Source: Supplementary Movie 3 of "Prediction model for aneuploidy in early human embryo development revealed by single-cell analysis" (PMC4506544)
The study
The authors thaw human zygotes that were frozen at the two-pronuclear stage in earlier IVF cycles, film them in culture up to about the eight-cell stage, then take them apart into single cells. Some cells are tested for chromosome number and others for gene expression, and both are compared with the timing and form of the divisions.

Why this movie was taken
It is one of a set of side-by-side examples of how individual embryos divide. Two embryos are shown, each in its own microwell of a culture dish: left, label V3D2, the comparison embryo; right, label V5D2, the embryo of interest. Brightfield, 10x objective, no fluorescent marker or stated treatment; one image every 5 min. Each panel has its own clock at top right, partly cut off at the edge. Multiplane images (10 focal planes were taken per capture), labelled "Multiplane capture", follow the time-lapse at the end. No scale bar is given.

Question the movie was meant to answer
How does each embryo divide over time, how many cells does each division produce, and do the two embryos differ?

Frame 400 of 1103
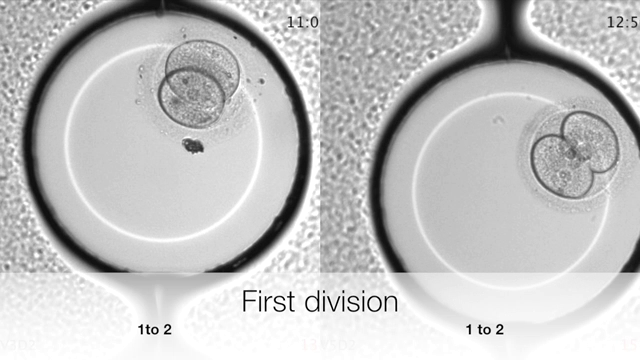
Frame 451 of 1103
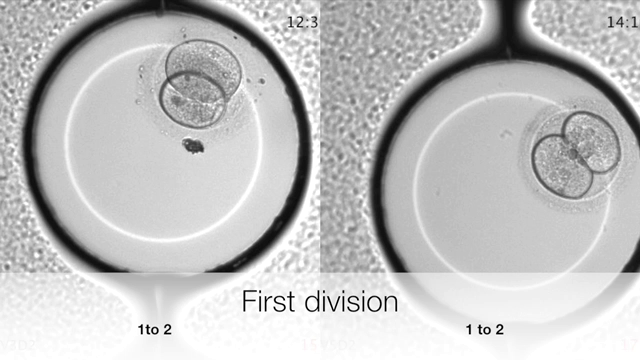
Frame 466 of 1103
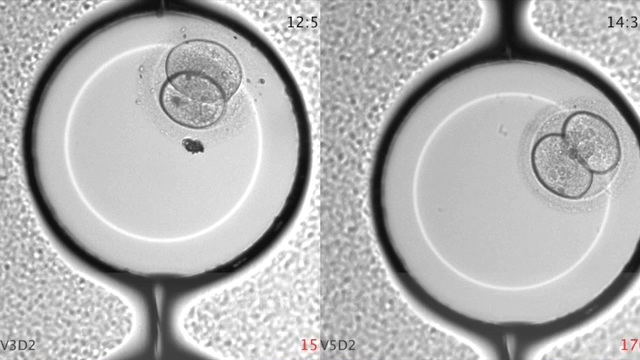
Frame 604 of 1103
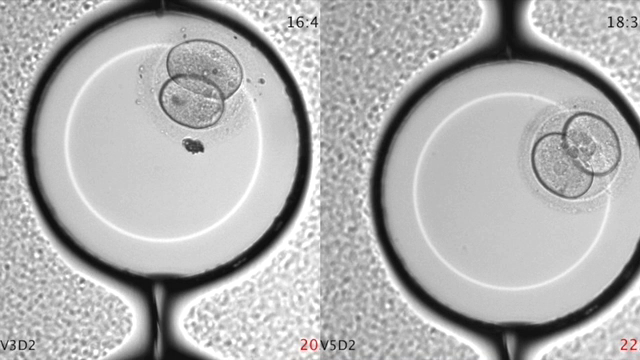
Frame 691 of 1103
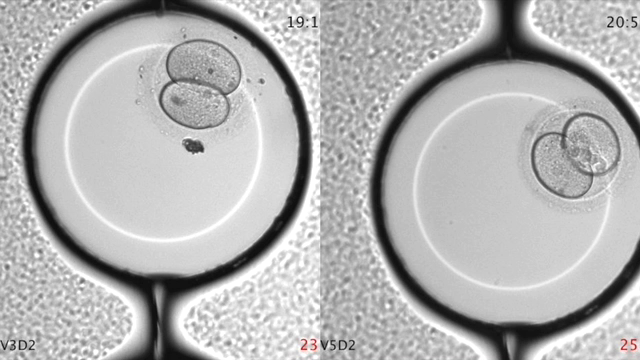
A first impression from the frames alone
Several small ringed bodies give way to one larger ring, which vanishes before the three-way division. Seen: about two hours after first cleavage, two or three small ringed bodies with dotted interiors stay grouped. They later appear as two abutting rings, then as one larger central ring from about 16:3x. That ring disappears within about five minutes at 21:1x. The sister's bodies persist through its own division, so those are unlikely to be nuclei; the loss of this ring before division is what a nuclear envelope would do. Inference: a multinucleated blastomere may have consolidated its nuclei before an abnormal mitosis. If so, a single look late in the cycle would miss the earlier defect. Vacuole fusion or a focus change remains possible.

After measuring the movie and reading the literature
Two nuclei slide past each other, not merge
In one cell of one two-cell human embryo, several probable nuclei look as if they merge into one before the cell splits three ways, but the large one never grew by the amount a merger predicts, a smaller one slid across it in the picture, and a second small body stood beside it later.

This concerns one cell of one embryo, and two needed tests cannot be run: there is no DNA or lamin label, and no focal stack before the division. Nuclear identity and depth are inferred.

The granular daughter of V5D2 appears multinucleated. Within about an hour of first cleavage two, perhaps three, pale-rimmed bodies with internal dots are grouped there, resembling nuclei of isolated two-cell blastomeres in the same study. They abut, and after about 17:1x one ring dominates. It vanishes within one or two captures at 21:1x, about 2.3 h before the cell cleaves into three. That fits nuclear envelope breakdown.

The proposed consolidation is poorly supported. The 'larger ring' is the right-hand nucleus, already 8.47 px in radius beside its smaller neighbour. It stays at 8.42-8.60 px up to frame 687, in 74 of 74 captures between 8 and 9 px. Fusion with a neighbour of 6-7 px predicts 9.40-9.85 px, and enlarged copies of those sizes were measured as 9.21 and 9.59. During the approach both outlines stay visible in 19 of 20 captures, although the centres are much closer than the radius sum. The lens where they cross is at least as dark as both nuclei added together, as for transparent bodies at different depths.

Later, in frames 641-677, a smaller ringed body with dots lies on the other side of the large ring, darker than all 30 interior control sites.

Several measurements do not help this reading. The left ring is lost after frame 561 (1 of 6 captures above null). No small body was found in frames 600-632. Contrast fell rather than stayed doubled. The large ring rises to 8.82 px in its last six captures, the size expected from absorbing a 5 px body, although a small body is still present then (2 of 30 sites as dark). That body weakens one capture before the ring goes. It may be a third nucleus. I put projection at 0.75 and true fusion at 0.15.

No other movie tests this: 0 of 2 has a multinucleated two-cell embryo. The paper shows the division, but the passages read do not describe these nuclei.

The biology is known. Separate nuclei gather into one spindle at the second mitosis, and multinucleated two-cell embryos cleave directly to five or six cells more often, odds ratio 2.64. What caused this three-way division is untested. The practical lesson, from one cell, is that a single plane can make several nuclei look like one.

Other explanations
1. True interphase fusion (0.15). For: about an hour of contact, one dominant ring, no second body found in frames 600-632, late rise to 8.82 px. Against: radius unchanged at 8.42-8.60 px for the roughly four hours between overlap and frame 687 where 9.4-9.85 is expected for the 6-7 px neighbour; overlapping outlines and a lens, not a neck; a small body later. The late rise comes while a small body is still seen (2 of 30 sites as dark), and may be swelling before breakdown (inference).
2. Vacuoles merging (0.04). Against: dotted interiors, loss before division. Round bodies in the zygote and sister persist and behave differently.
3. Focus change alone (0.05). Focus drift affects contrast (blurred ring, frames 575-600), but the bodies move laterally and the final loss is complete while cell edges stay sharp.
4. Video artefact (below 0.01). Captures differ and drift is negligible.

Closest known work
Nearest: PMC11199590 (opened). Live DNA and tubulin imaging of human embryos; each nucleus of a multinucleated two-cell blastomere condenses and its chromosomes gather in one second spindle; multipolar segregation in 2 of 9 second mitoses. Same: separate nuclei kept until mitosis. Differs: labelled, and the daughters shown are mononuclear. What is left as new: only that one unlabelled plane can make such nuclei look merged hours before mitosis, in one cell.
PMC5132229 (opened, passages): direct unequal cleavage at the two-cell stage, 2 to 5 or 6, in 15.0% of embryos multinucleated there against 6.3% of others, OR 2.64. Same sequence; no nuclear tracking in the passages read.
PMC9498959 (opened, passages): 89.6% of two-cell nucleation errors absent at four cells.
PMC11805727 (opened, passages): classes of two-cell nuclear error.
PMC13490168 (opened, passages): errors called transient two-cell events.
PMC4074839 (opened, passages): time-lapse detects 25% multinucleation against under 5% by one look.
PMC5575028 (not opened; abstract): tripolar mitosis in arrested embryos.

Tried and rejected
A first ring fit allowing small radii locked on the dark overlap. The kymograph was too saturated. Left-ring fits after frame 581 sit on texture inside the main ring, and a null test shows the left ring is not reliable after 561. Doubled contrast after overlap was tested as proof of stacking and came out against it; focus also changes contrast, so it is not decisive. The first null for the late body, 11 sites, contained two very dark sites, probably edges, and was replaced by 30 interior sites. The final ten-plane stack shows five cells after division and cannot answer the question. The sister's nuclei could not be separated from its persistent bodies.

